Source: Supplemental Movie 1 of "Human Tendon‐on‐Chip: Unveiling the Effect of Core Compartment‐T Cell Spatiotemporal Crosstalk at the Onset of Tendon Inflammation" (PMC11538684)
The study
The authors build a microfluidic chip with human tendon cells in a platelet-lysate hydrogel with aligned magnetic microfibres (central, core compartment) beside a lateral channel lined with endothelial cells (EA.hy926). They use it to study circulating T cells and tendon inflammation.

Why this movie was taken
It is labelled C1-Tc, a control: core not treated with IL-1β, and non-activated Jurkat T cells introduced through the vascular channel after about a week of co-culture. Green marks the T cells (tGFP-expressing line; a legend also says green cell tracker). Single fluorescence view, epifluorescence microscope. The methods give one image every 15 min for 24 h; the title text says "1 frame/second, Speed (8X)", so the real time covered by this file is unsure. No clock or scale bar is visible in the frames seen, and nothing in them labels the compartments. The title text is animated.

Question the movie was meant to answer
Where are non-activated T cells in the untreated chip, and how, if at all, do their positions change over time?

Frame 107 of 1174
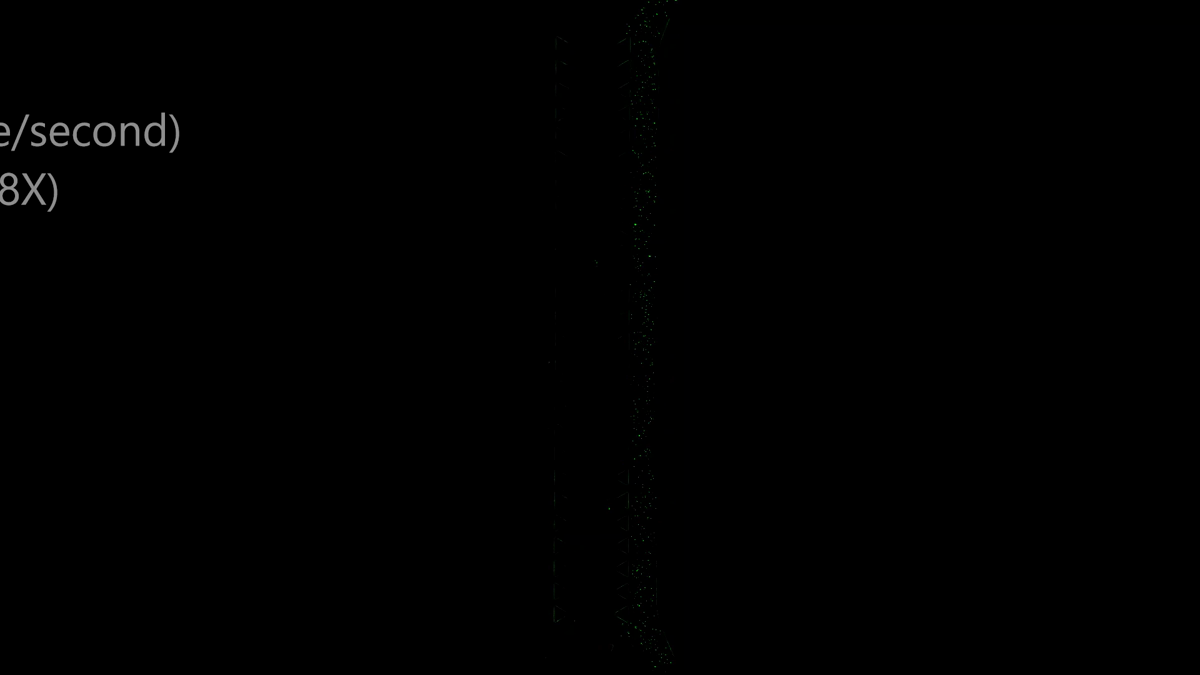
The chip models a tendon and its blood supply. Tendon cells sit in a platelet-lysate hydrogel with aligned fibres, and an endothelial layer lines the neighbouring channel through which Jurkat T cells were introduced. Only the T cells are labelled, so the tendon cells and endothelium must be inferred. In vessels, T cells leave the blood when inflamed endothelium displays adhesion molecules such as ICAM-1 and VCAM-1, which engage activated integrins, while chemokines guide the cells into tissue. In other work, IL-1β makes endothelial cells hold more Jurkat cells (PMC5622139). This control omits IL-1β and T-cell activation, so it probes how far T cells spread without those deliberate cues; tendon cells or platelet lysate could still supply some chemoattractants.

The T cells have probably just settled in the vascular channel. About 75 points could be told apart there in the first image and about 200 now, and roughly a quarter of the brighter ones had no match from the second image to the third, against almost none in the last step; a change of focus could add to the rise in number. The population forms one narrow band that bends away from the core at both ends, with no single large aggregate. Two facing rows of small posts, outlined by scattered light or autofluorescence, mark the edges of what is probably the hydrogel core: one row runs along the band, and the faint broken line farther across is the other. Two clear signals lie between the rows, a single bright point near the channel and a loose cluster of faint spots near mid-core. They could be T cells already in the core, but one image cannot separate migration from displacement during loading, or from debris.

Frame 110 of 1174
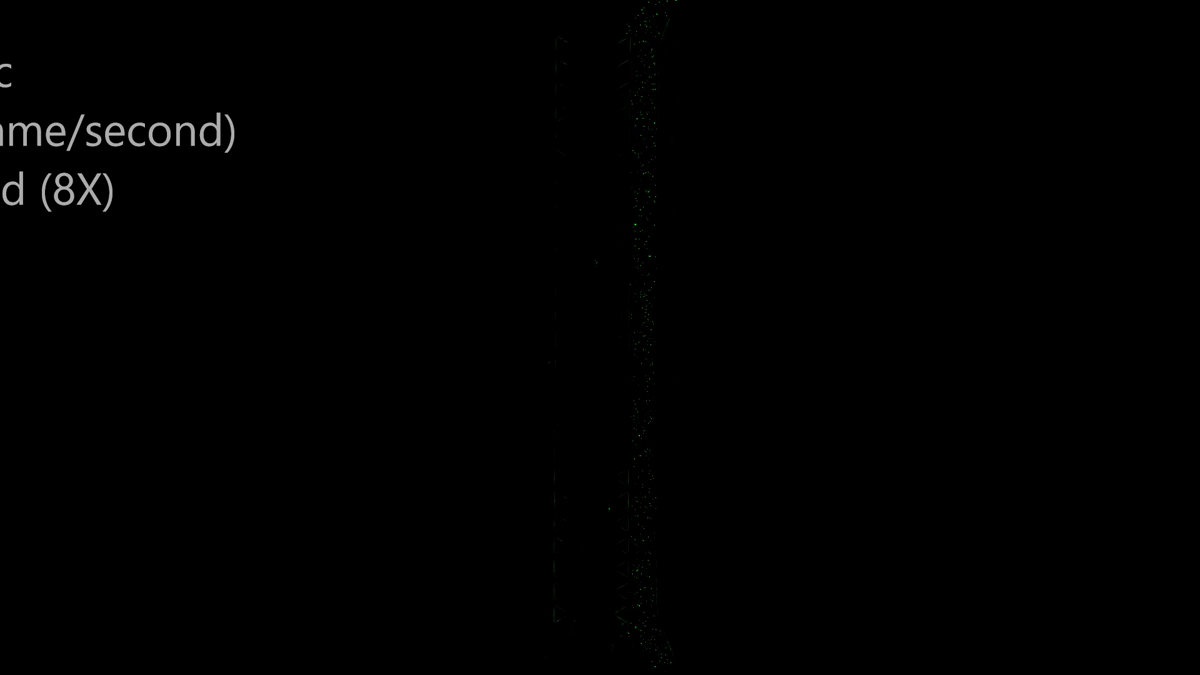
The T cells hold their places: the population still lies along the probable vascular channel, and the two signals in the core stay where they were. This is probably one true image step. The file is a run of 289 still images, each held for just under four frames, so the title's "1 frame/second, 8X" most likely describes playback; the images would be 5 min apart if they cover 24 h, or 15 min apart if they cover 72 h. Across this step nearly every cell that can be followed moves by less than about 2% of the channel width. T cells average more than 10 µm per minute in lymph nodes (PMC4865483), which would carry a cell several diameters in 5 min, so these cells are not crawling at that pace. That fits non-activated cells on unstimulated endothelium, but does not show firm adhesion, since cells resting on the channel floor in still medium would look the same. The signals in the core remain unexplained; only a change in their position or number could suggest migration.

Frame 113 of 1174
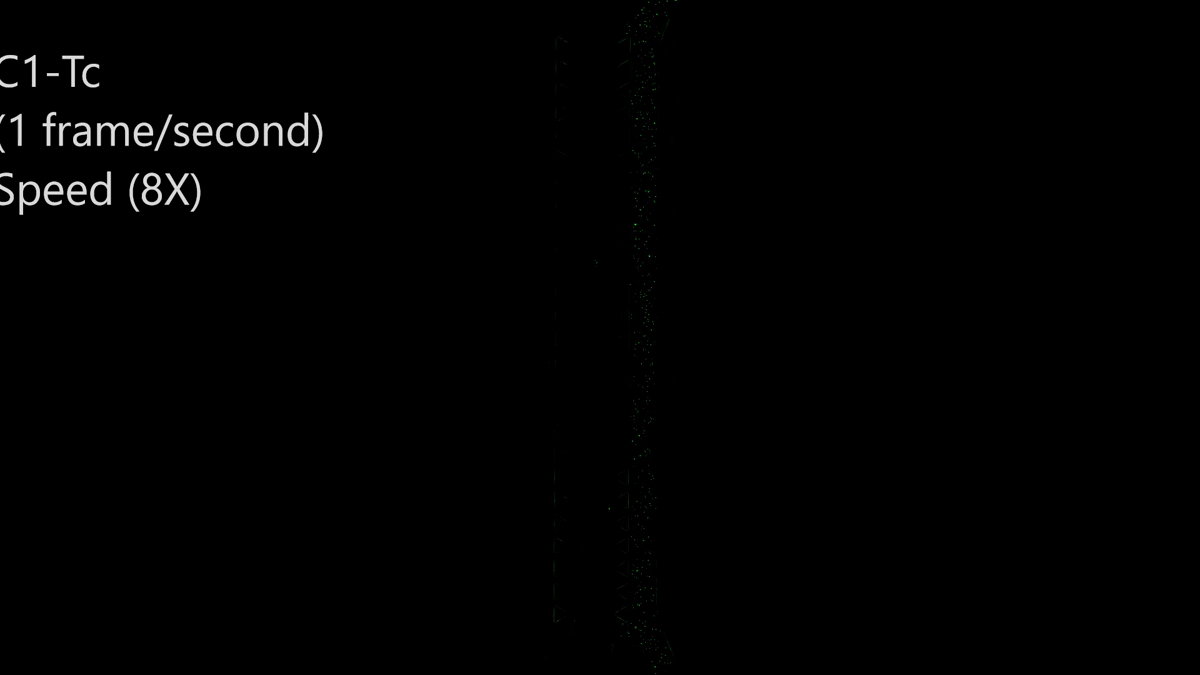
The T cells give no new information here, because this is probably the same image as in the previous view, held on screen. The cells remain spread along the probable vascular channel and the two signals in the core keep their places. Any cell that looks slightly fainter is affected by video compression, not by cell death, loss of tGFP or detachment.

The unchanged pattern therefore says nothing about flow along the channel, and adds no evidence for or against T cells crossing the endothelium.

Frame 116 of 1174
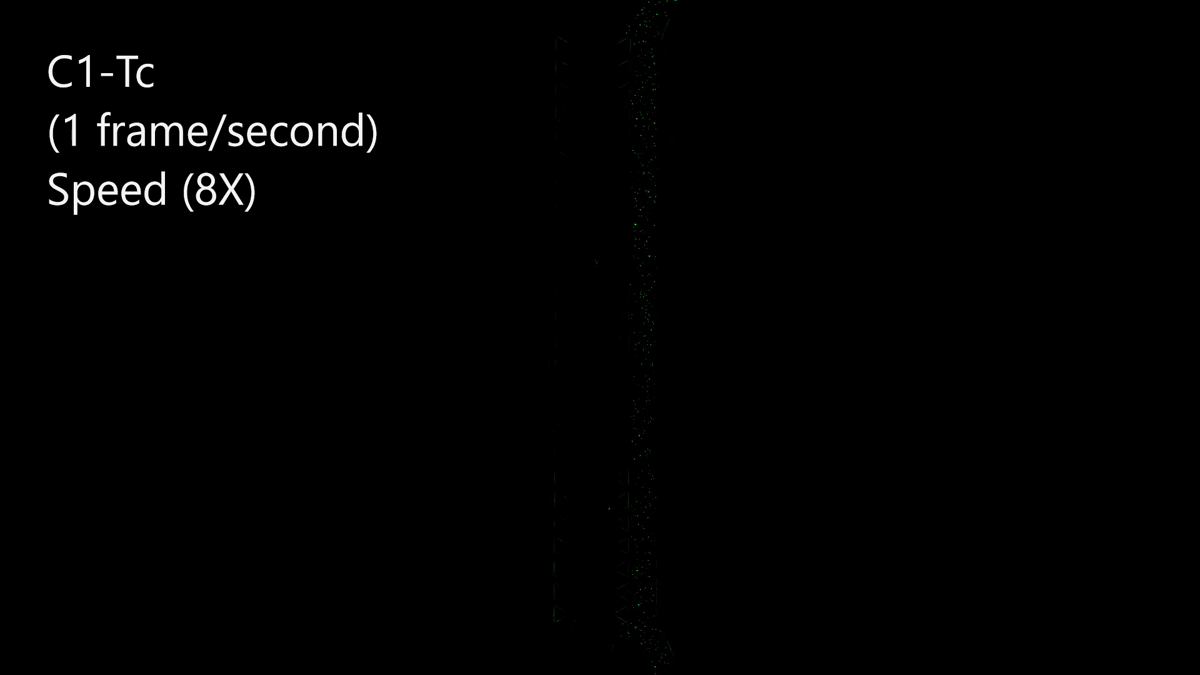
The T cells stay put through a new image: they remain spread along the probable vascular channel, and the two signals in the core keep their positions. Nearly all the cells that can be followed move by no more than about 2–3% of the channel width. Some of the dimmest cells are harder to make out, but no matching shift in position accompanies this, so video compression explains it better than cells detaching or losing tGFP.

This is probably the second true step since the first view, 10 min in all at 5 min per image, or 30 min at 15 min per image. The stillness is therefore real behaviour of the T cells and no longer a repeated view. It argues against bulk flow carrying cells along the channel during these steps, but cannot yet separate quiescent endothelium, weak integrin activation or lack of chemokine in the untreated core from cells simply resting under gravity.

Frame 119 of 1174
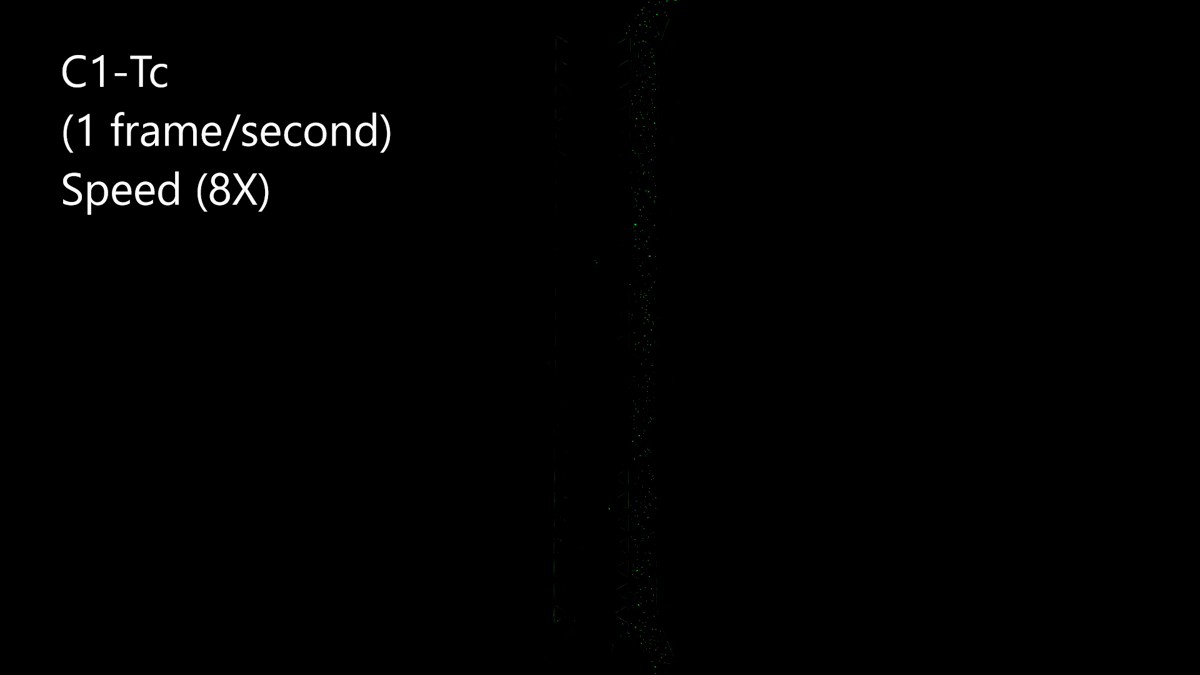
The T cells again hold their positions through a new image. The population stays along the probable vascular channel, and the brightest cells within it and the two signals in the core are where they were. Cells that can be followed move by no more than about 4% of the channel width since the second image in this series, which is less than a cell's apparent diameter. One dim cell beside a gap between posts has probably crept slightly toward the post row, but it stays on the channel side, and a shift this small in so dim a cell could still come from compression.

Three true steps now show the same pattern, 15 min in all at 5 min per image, or 45 min at 15 min per image. These cells are settled or weakly motile, as non-activated Jurkat cells often are. No additional cells are evident on the core-facing side, so there is still no sign of entry into the untreated core.

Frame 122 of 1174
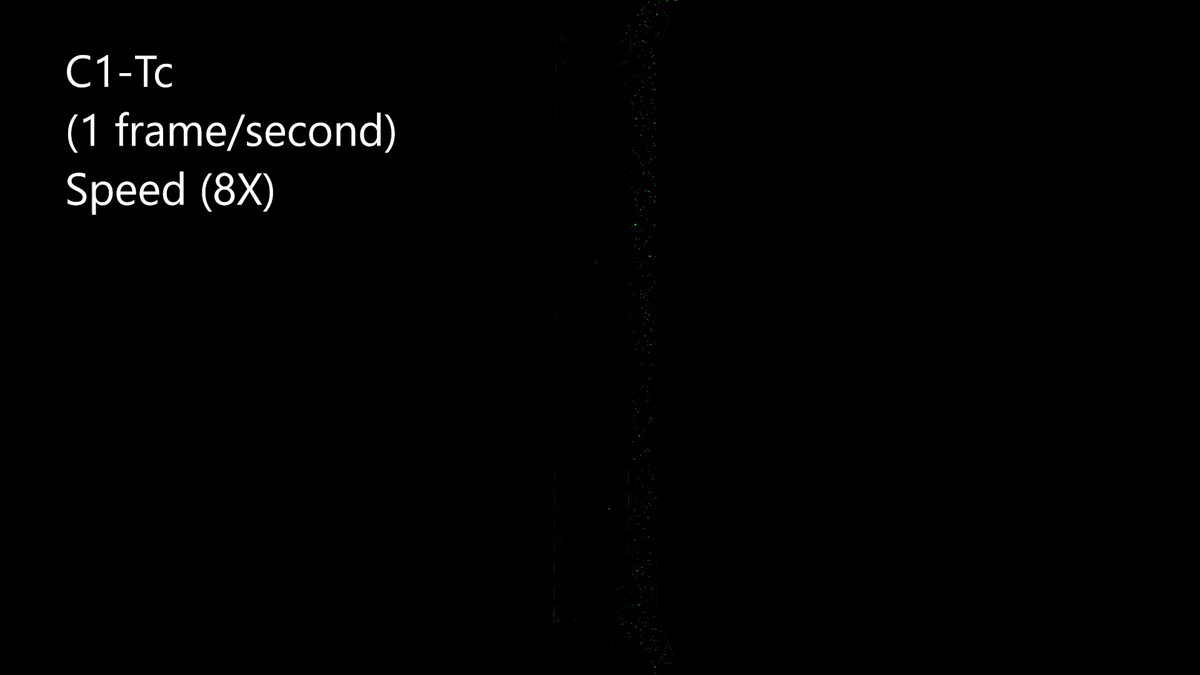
The T cells show no redistribution in this fourth image step. Since the first view, about 95% of the cells in the probable vascular channel can be followed throughout; half of them have moved by less than 1% of the channel width and nearly all by less than about 5%, with no shared direction. The two signals in the core also stay in place. Among the dimmer cells, small patches look crisper or fainter because the video refreshes its whole picture just before this view, so nothing here shows flow, detachment or entry into the core.

These four steps cover 20 min if the images are 5 min apart, or 1 h if they are 15 min apart. Two or three cells have shifted by about their own apparent diameter, so slight local creeping or rocking is possible, but persistent crawling is not seen. The cells have probably settled on the channel floor or endothelium, though gravity in still medium could hold them there as well as integrin adhesion.

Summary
The chip models a tendon's blood supply: T cells in an endothelium-lined channel sit beside a hydrogel core of tendon cells. In vessels, T cells usually exit when endothelial ICAM-1 and VCAM-1 hold their activated integrins and chemokines guide them outward. This control omits IL-1β and T-cell activation, so it shows the distribution without those deliberate cues.

Across frames 107–122, most T cells stay as separate points along the probable vascular channel, which lies outside two rows of posts that probably bound the core. About 95% of the channel cells can be followed throughout; half move by less than 1% of the channel width and nearly all by less than about 5%, with no shared direction. Two signals between the post rows also keep their positions. Changes in dim cells come mostly from compression, and I saw no flow, detachment or entry into the core. A title card fills the file until about frame 90, then 289 still images follow, so these frames are the fifth to ninth images. If the images cover 24 h they are 5 min apart and these frames span 20 min, starting 20 min after the first image; at 15 min apart they span 1 h, starting 1 h after it. Before frame 107 many cells were still changing place, so the population has probably only just settled. The stillness fits settled or weakly motile cells, but cannot separate adhesion from gravity in still medium.

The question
The movie frames I saw answer where the cells are: in frames 107, 110, 113, 116, 119 and 122 most non-activated T cells lie in the probable vascular channel, with only two clear signals in the probable core. The compartments are unlabelled, so that assignment is inferred from the post rows.

They answer how positions change only over a short time: four true image steps show almost no movement. The rest of the file shows the band staying in the channel with no build-up of points in the core, and brighter points in the channel falling from about 120–135 to about 100 by the end; bleaching, focus or cell loss could explain that fall. Low entry into the untreated core is therefore consistent with this movie, but one chip cannot show that the missing IL-1β or T-cell activation is the cause. Comparison with replicates and the IL-1β-treated chips is needed.

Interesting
The two signals in the core are probably not ordinary migrating T cells. From about frame 166, the single point near the channel slides lengthwise through the core region at a steady third of the channel width per image and is lost after about frame 204, which looks more like drift than crawling. At the same image, the mid-core cluster abruptly becomes a much brighter object several cell widths long. I am confident of these changes and unsure what the objects are: a displaced cell, a clump, debris or a fibre fragment. Confocal imaging with a CD3 stain and an endothelial marker such as CD31 would separate these.

The T cells remain dispersed, with no large aggregate in these frames. This could mean little cell–cell adhesion, as might be expected without activation, or simply even loading. I am confident of the dispersion at this scale, but small clusters would be unresolved. Gentle flow at higher magnification would test whether cells are held by endothelium, and blocking ICAM-1 or VCAM-1 would test by which molecules.

A few points are persistently much brighter than their neighbours, the brightest about five times the typical cell. They could be high tGFP expressers, doublets or cells nearer focus. The difference is clear, its cause is not. Flow cytometry of the stock would measure the spread in tGFP, and z-stacks with a nuclear dye would reveal doublets and focal differences.

